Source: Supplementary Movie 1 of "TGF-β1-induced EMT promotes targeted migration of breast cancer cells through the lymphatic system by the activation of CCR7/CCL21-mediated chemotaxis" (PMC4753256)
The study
The authors use mouse mammary cell lines, with or without epithelial–mesenchymal transition (EMT), in mouse footpad injections and 3D co-cultures to ask how EMT relates to tumor cell movement and to lymphatic and blood vessel endothelial cells.

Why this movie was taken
It is a live view of the 3D co-culture bead assay. Round dextran-coated Cytodex-3 beads carrying GFP-labeled EpXT cells (green; mouse mammary cells stably in EMT through TGF-β1 and oncogenic Ras) are mixed 1:1 in a fibrin matrix with beads carrying red-labeled immortalized human lymphatic endothelial cells (iLEC; called DsRed, made with an mCherry lentivirus). Green and red mark cell identity only. Single merged field, confocal, 10x objective, 5 to 9 z slices per field about every 15 min at 37 °C. The text says 24 h of filming, the methods 48 h; no clock or scale bar is visible in the two frames supplied. Another movie uses EpH4 cells, the parental epithelial line.

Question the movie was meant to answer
What do the green and red cells do over time, on and around their beads, and does their behavior depend on position relative to the other beads?

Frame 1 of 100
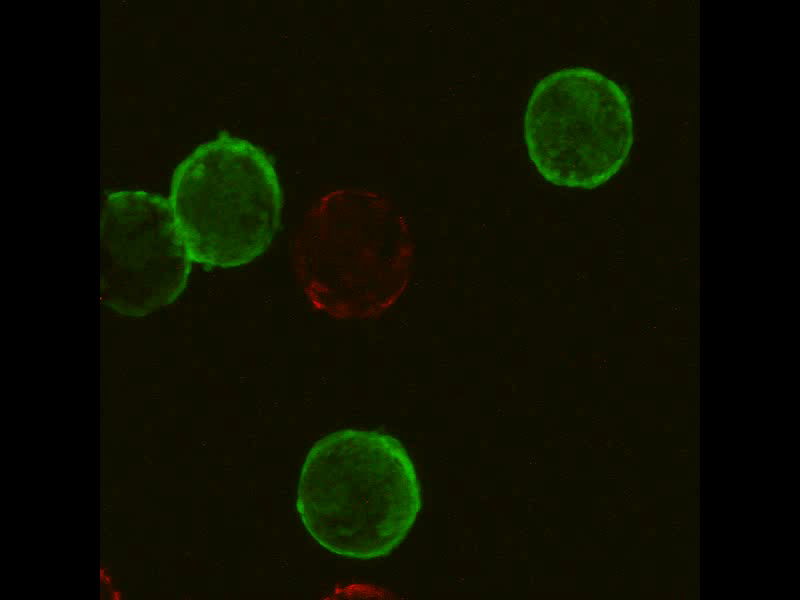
Two cell types share a fibrin gel here, each starting as a layer on its own dextran beads, so any cell that leaves must enter the matrix. The GFP-labelled EpXT cells are mammary cells held in EMT by TGF-β1 and oncogenic Ras. In other systems, such cells loosen their cadherin junctions, polarize front to rear, and invade using actin protrusions, integrin adhesion and matrix proteolysis. The mCherry-labelled lymphatic endothelial cells (iLEC) can sprout in fibrin, and lymphatic endothelium is known to secrete chemokines such as CCL21 that attract CCR7-bearing cells. The experiment asks whether either population moves out, and whether it is biased toward the other.

At this point both populations are still on their beads, with no labelled cells visible in the gel between them. EpXT cells form nearly continuous coats, broken only by a few short bumps that could be early protrusions or simply rounded cells. The iLEC coat looks thinner and patchier, though uneven mCherry expression could also explain that. The layout offers a built-in comparison: two touching EpXT beads lie close to an iLEC bead, another EpXT bead sits between iLEC beads, and one is more isolated. A directional cue should make their later outgrowth lopsided; no such bias is evident yet.

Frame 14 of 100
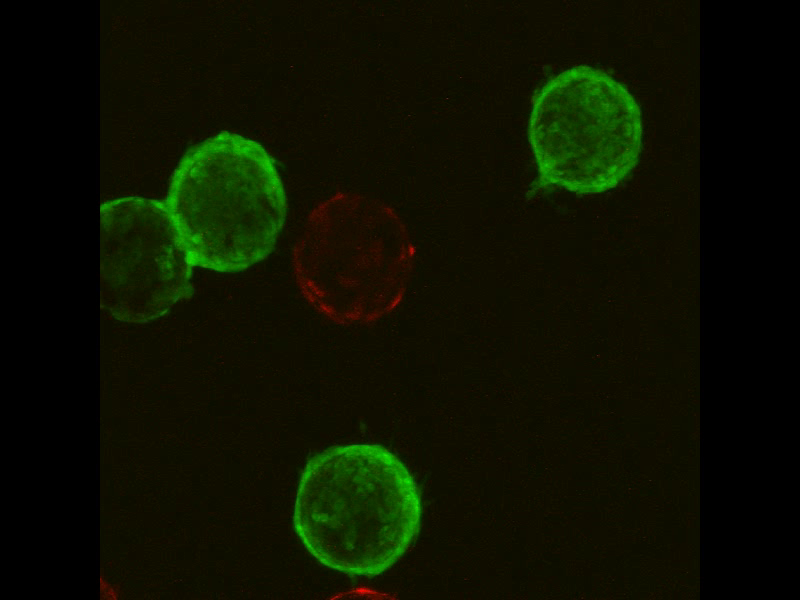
The EpXT cells have started to leave their beads, while the iLECs largely stay put. On the isolated EpXT bead, one site on the flank facing the central iLEC bead swells into a bump, then lengthens steadily into a frayed, tapering projection in the gel. That persistence suggests an invading cell, probably led by actin-driven protrusion with fibrin adhesion and degradation. Shorter projections on the same bead's far side argue against a strict directional response.

The EpXT bead between iLEC beads first forms rounded bumps that flatten again, so such bumps alone do not signal invasion. It later extends faint, fine processes on several sides, including toward both iLEC beads. One small rounded GFP body already lies free above it, probably a cell that left at another depth or was shed. The bead also closes much of its gap to the lower iLEC bead; cell traction through fibrin could do this, but so could gel settling.

The iLECs form small points without sustained sprouts. Lopsided outgrowth on one bead hints at attraction but does not establish it.

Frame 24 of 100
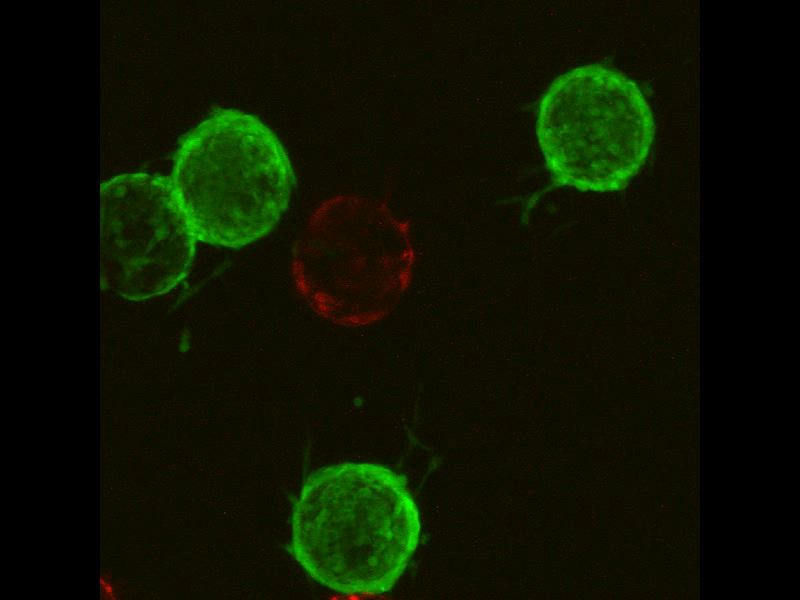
EpXT cells now leave their beads, and one has probably reached lymphatic endothelium. On the lower of the paired beads, a bud elongates into a cell trailing a thin tail; the tail is lost and the cell moves on separately. This fits mesenchymal migration, with a protruding front and a rear that releases adhesion. It heads away from its bead, not straight toward the central iLEC bead. A second, spindle-shaped cell then appears beside the pair.

On the central iLEC bead, GFP appears as a small patch on the edge facing the pair (about frame 19) and lengthens inward into a streak. That fits an EpXT cell spreading over endothelium, although a cell at another depth would look similar in projection.

The isolated bead's projection stays attached but forks, probably as leading protrusions explore the matrix. The bead between iLEC beads extends longer, branching processes, most prominently on the side facing the central iLEC bead.

One iLEC flank now raises points and a faint thread, perhaps a first sprout. EpXT beads shift in different directions while the central iLEC bead barely moves, so uniform gel settling is unlikely; local forces are plausible.

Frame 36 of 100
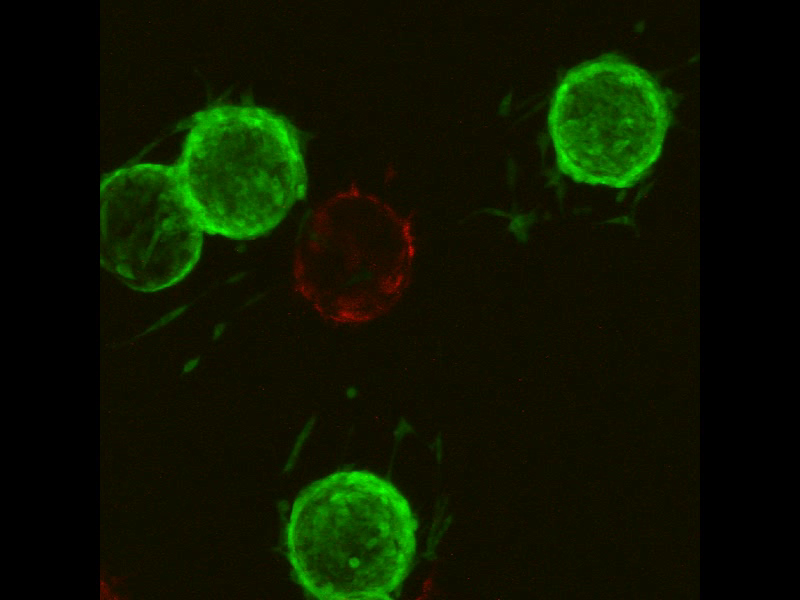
EpXT invasion shifts from a few leaders to widespread single-cell dispersal, and EpXT cells appear to crawl over lymphatic endothelium. The GFP streak on the central iLEC bead stretches to its middle, then separates into a wedge-shaped body that moves on and a patch left at the edge facing the pair. The isolated bead's forked projection breaks away early and becomes a branched, star-shaped cell that then barely advances, probably probing fibrin. More cells follow, mostly on the flank facing the iLEC bead, but others leave on the far side. Around the lower bead, processes become separate spindle cells, several pointing toward that iLEC bead.

Below the pair, the first escaped body parts into two unequal ones without first rounding up, so two cells that left in tandem seem likelier than a division. The neighbouring spindle moves away from the iLEC bead. Shared alignment suggests guidance along fibrin fibres, so attraction remains unproven.

The iLECs begin to emigrate. The central bead's thread detaches by frame 29 as an elongated body, then shortens and rounds while keeping its mCherry, as a migrating cell would. Another iLEC process emerges beside the lower EpXT bead. The pair's upper bead drifts toward the central iLEC bead, while the isolated and lower beads drift away.

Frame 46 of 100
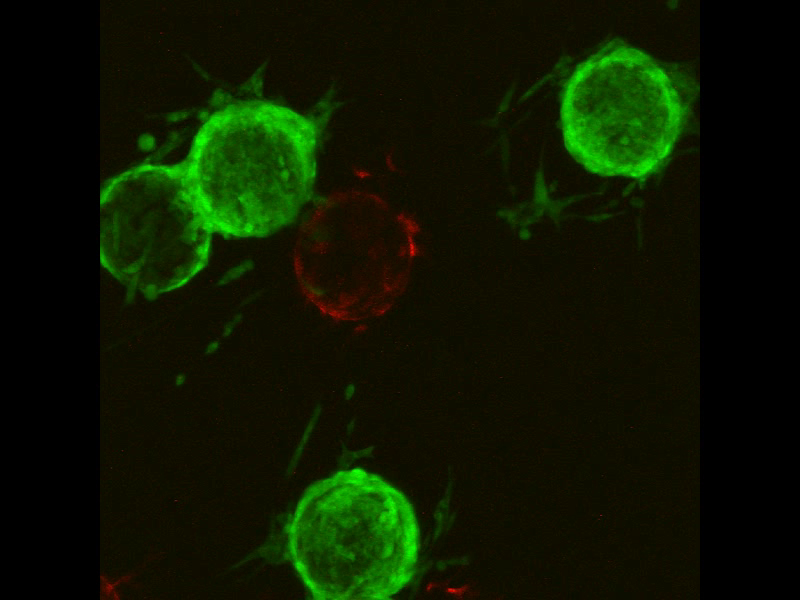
EpXT invasion now spreads to all of the GFP beads, and its direction argues against simple attraction to lymphatic endothelium. The pair's upper bead, nearest the central iLEC bead, sends its most prominent pointed protrusions away from it, though it drifts closer and a short GFP process now spans the narrow gap. On the iLEC bead, the wedge-shaped GFP body reaches the lower edge and flattens into a crescent that follows the bead's curve, which strengthens the view that EpXT cells are moving on the endothelial surface.

Beside the isolated bead, a second star-shaped cell and then a spindle cell leave and converge on the stalled leader, forming a cluster. They may be following loosened or aligned fibrin, or adhering to one another.

Below the pair, a cell rounds into a sphere for two frames, elongates and becomes two bodies of similar GFP content that separate. This is the sequence expected of mitosis, although fragmentation remains possible.

The iLECs become more active: the point at the top of the bead detaches as a second free body, one flank thickens, and a small piece leaves the base. The first free body persists and changes shape, which favours migrating cells over shed fragments; none forms a continuous sprout.

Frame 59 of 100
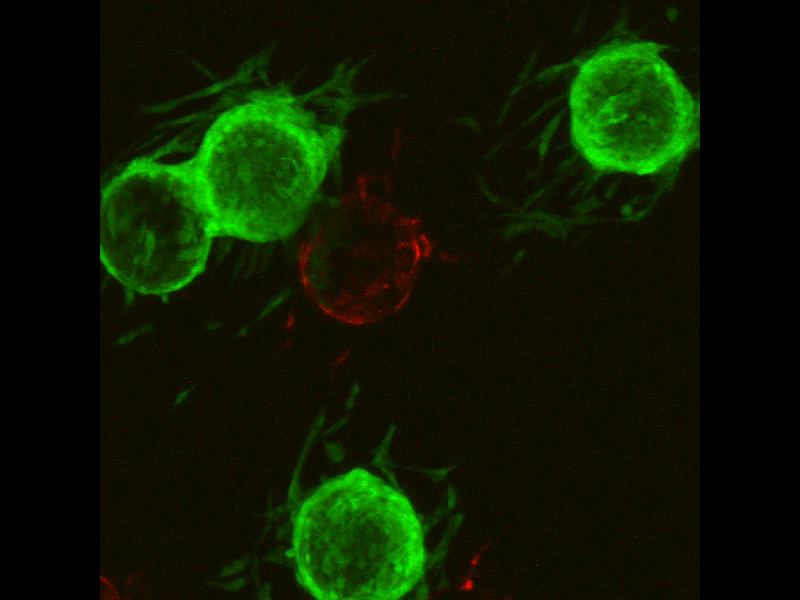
EpXT invasion accelerates into a dense fan of spindle cells, while other EpXT cells spread over the lymphatic endothelium. The pair's upper bead still sends its longest, near-parallel processes away from the iLEC bead, while short ones newly emerge below, beside it. Shared alignment again suggests guidance by fibrin strained by traction, although a soluble cue is not excluded. EpXT cells also thicken the bridge joining the pair. On the iLEC bead, GFP grows from about 6% to 18% of the visible face, always from the side toward the pair, and mCherry weakens there as it strengthens on the far flank. EpXT cells may be covering or displacing endothelium.

The isolated bead's cluster spreads into separate spindles and a flattened band, and a rounded cell there pinches into two bodies, as in mitosis. A rounded cell below the pair re-elongates undivided. Of the two division products there, the lower stays a separate cell; the upper lines up with a neighbouring spindle, and together they advance toward the iLEC flank.

More iLECs leave: a flank point becomes a free, elongated body, another lengthens, and the piece below moves outward. Directed, changing shapes favour migrating cells over shed debris, but no multicellular sprout forms.

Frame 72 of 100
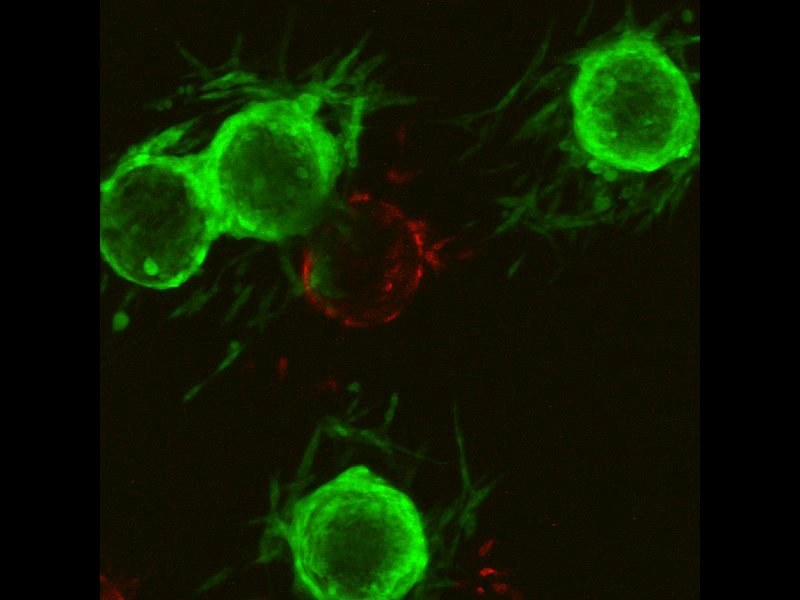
EpXT invasion is now a spreading field of single cells, with growing cover of lymphatic endothelium but still no consistent direction in the gel. Short processes beneath the upper paired bead become free, near-parallel spindles, many lying farther out and pointing past the iLEC bead. One thin process reaches that bead's flank, joining GFP that already lines it and now covers about a quarter of its visible face with pointed, cell-like fronts; mCherry keeps fading on that side. Along the upper bead's side, a strand of cells peels off and bends toward the iLEC bead, while the outward-facing fan stays dense. Local contact, shared fibrin tracks or a soluble cue could explain this mix.

Two EpXT cells at the lower paired bead round up and stay compact across several frames without dividing, so weakened adhesion or stress is plausible. Above the EpXT bead between iLEC beads, another rounds and pinches into two touching bodies within about two frames, as in mitosis.

The iLECs disperse too: a body leaves the top of the bead, those below move farther out, and one flank branches. Near the lower EpXT bead, one elongated iLEC body gives way to several, by division, separation or arrivals. None forms a connected sprout.

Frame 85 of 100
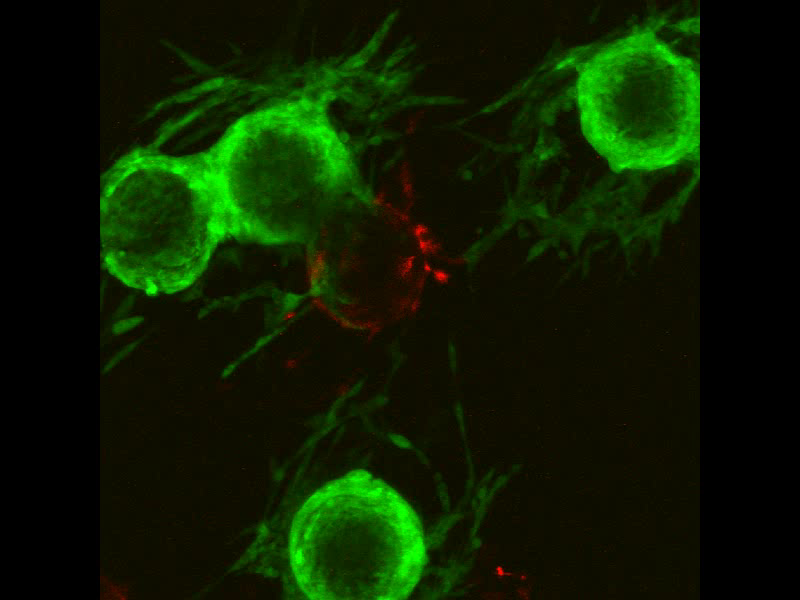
EpXT cells now engage the lymphatic endothelium from several sides, though not exclusively. The strand peeling off the upper paired bead first touches the top of the iLEC bead, then thickens into a short bridge against the bead's side, as if cells were adhering and pulling. Below the pair, the long spindle advances to the iLEC flank, where a branched EpXT cell joins it. Spindles from the lower bead extend upward. The isolated bead's cells merge into a web whose leading process meets the tip of the branching iLEC flank and stays against it from about frame 76. A soluble cue could contribute, but the outward-facing fan persists and contact or traction-aligned fibrin remains possible.

The iLECs meet them partway: elongated bodies stretch from the top of their bead, and the flank branch reaches the EpXT process. The remaining coat becomes patchier beneath spreading GFP, now about a third of its visible face, through emigration, EpXT cover or a focus change.

The free rounded EpXT cell below the pair re-elongates after many frames without dividing, so its rounding was a reversible loss of adhesion or spreading. Near the isolated bead another rounds and becomes two touching bodies within two frames, as in mitosis.

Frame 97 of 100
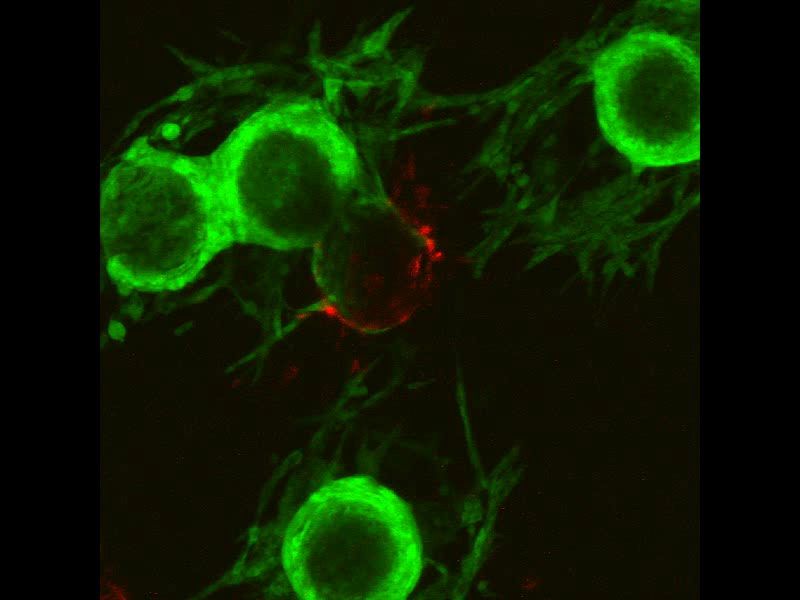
EpXT cells now knit together as much as they engage lymphatic endothelium. Cells from the upper paired bead's outward fan and the isolated bead meet in a strand passing above the iLEC bead, while other fan cells run in an arc around their own beads. Cell–cell adhesion and shared, traction-aligned fibrin could stabilize such bridges. The isolated bead's leading process advances no farther but stays docked at the tip of the iLEC branch, so contact may have halted it.

Elsewhere contact deepens: GFP spreads along the iLEC bead's side, base and upper edge to about two-fifths of its visible face, suggesting that EpXT cells spread over it, while mCherry is nearly gone from the side facing the pair. An iLEC body brightens where the EpXT spindle joins the bead and extends along it, consistent with heterotypic contact.

A free iLEC body rounds up for several frames, then gives way to faint, diffuse signal; respreading, division or death are all possible. Several EpXT cells also round up. One above the lower bead becomes a short, two-lobed body within about two frames, as in mitosis, but its daughters cannot be followed.

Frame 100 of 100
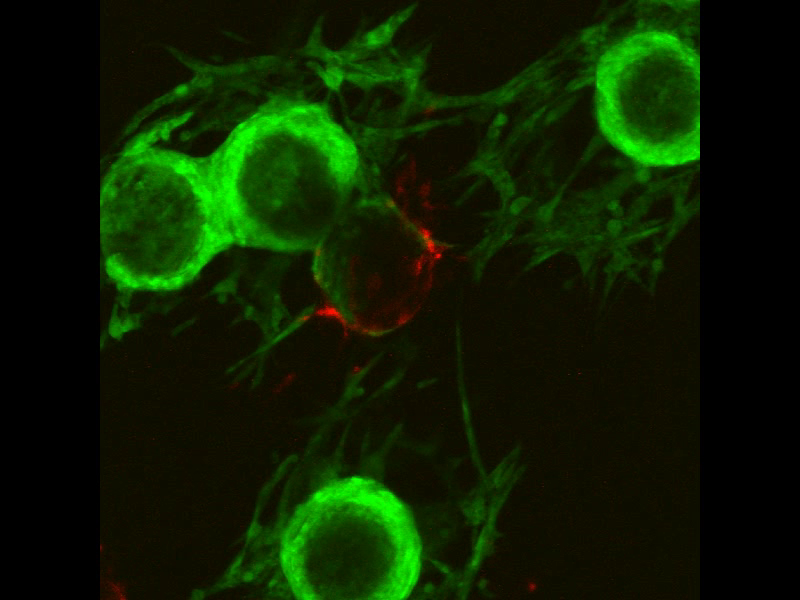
EpXT cells keep remodelling an established network rather than starting a new phase of invasion. The cell rounded above the lower paired bead re-elongates within one frame into a spindle parallel to its neighbours, and the rounded cell below that bead becomes irregular and spread. Neither clearly yields two daughters, so reversible loss and regain of adhesion fits, although division out of focus is possible. Respreading along neighbours again suggests shared fibrin tracks.

Contact with lymphatic endothelium persists: the iLEC body at the EpXT spindle broadens and stays aligned with it, GFP overlies more than two-fifths of the iLEC bead's visible face, and the isolated bead's leading process remains against the iLEC branch. One fine EpXT process from the lower bead reaches farther toward the iLEC bead's flank.

By the end, EpXT cells have dispersed from every GFP bead, and iLECs more sparsely as single cells. Position shapes where they make contact, but outward-facing invasion means attraction to endothelium remains unproven without EpXT-only beads for comparison.

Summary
Two cell populations start on dextran beads in fibrin and diverge. Times assume 15 min per frame, which the movie cannot confirm. At the start, both coats are confined to their beads. By frame 14 (about 3 h), EpXT cells extend tapering processes and one free body lies in the gel; by frame 24 (about 6 h), cells are seen leaving. By frames 36–59 (about 9–15 h), many spindle-shaped cells have dispersed singly or in near-parallel fans. This fits mesenchymal migration, which in other systems uses actin protrusion, integrin adhesion and proteolysis; none is measured here. Some EpXT cells round up and split into two bodies, as in mitosis (clearest at frames 40–46); others round and respread. The iLECs emigrate later and more sparsely: a first body is free by frame 29 (about 7 h) and more follow by frames 46–59, without a lasting multicellular sprout.

EpXT signal is on the iLEC bead far earlier than late contact would suggest: a patch appears about frame 19 (about 5 h), moves across the bead, and GFP then spreads from the side facing the paired beads to about 6% of its visible face at frame 46, 18% at 59, 34% at 85 and 43% at 100. EpXT cells from separate beads join in strands by frames 85–100. Cell adhesion and traction-aligned fibrin probably help organize this network.

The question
The movie answers this partly. EpXT cells invade as single cells and later network, while fewer iLECs migrate individually. In the companion movie, EpH4 cells thicken their coats but stay at their beads, so invasion belongs to the EpXT cells rather than to the gel or the iLECs; iLECs leave their beads there too, so their emigration does not need EpXT cells. Position matters, but not in one direction. The isolated bead's early outgrowth favours its iLEC-facing quadrant (GFP in 16% of the nearby gel at frame 36, against 1–6% elsewhere), and its leading process meets an iLEC branch tip from frame 76. The nearest bead does the opposite, with least gel outgrowth toward the iLECs at frames 46–59, although its cells may have crossed directly onto them. TGF-β1-treated lymphatic endothelial cells do release factors that promote EpXT invasion in other assays (PMC10700205). Contact is therefore clear in projection, but attraction is not shown. One field per condition, cropped neighbours and no EpXT-only control limit the answer.

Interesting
1. As GFP spreads over the iLEC bead, mCherry on the side facing the paired beads falls by about 80%, while the opposite flank brightens about fourfold (frames 1–100), so bleaching is unlikely. EpXT cells might displace or retract endothelium, as MCF-7 spheroids open gaps in lymphatic monolayers through 12(S)-HETE (PMC3142797). Emigration, shading by the overlapping EpXT bead or a focus change could explain it. Confidence is low to moderate; test with full z-stacks, VE-cadherin staining and lipoxygenase inhibition.

2. The upper paired bead slides about half a bead diameter, mostly past the iLEC bead, while closing the last narrow gap to it. The isolated bead moves away by about half a diameter, and the lower bead by about a third, toward another iLEC bead. EpXT cells may pull beads through fibrin. Confidence is moderate for local force, low for its source; test with tracer particles, cell-free beads and myosin inhibition.

3. EpXT fans run in parallel arcs, then join cells from a separate bead (frames 85–100). Traction-aligned fibrin could guide cells and link distant groups; adhesion or soluble cues are alternatives. Confidence is moderate; test with labelled fibrinogen, altered gel stiffness and EpXT-only pairs.

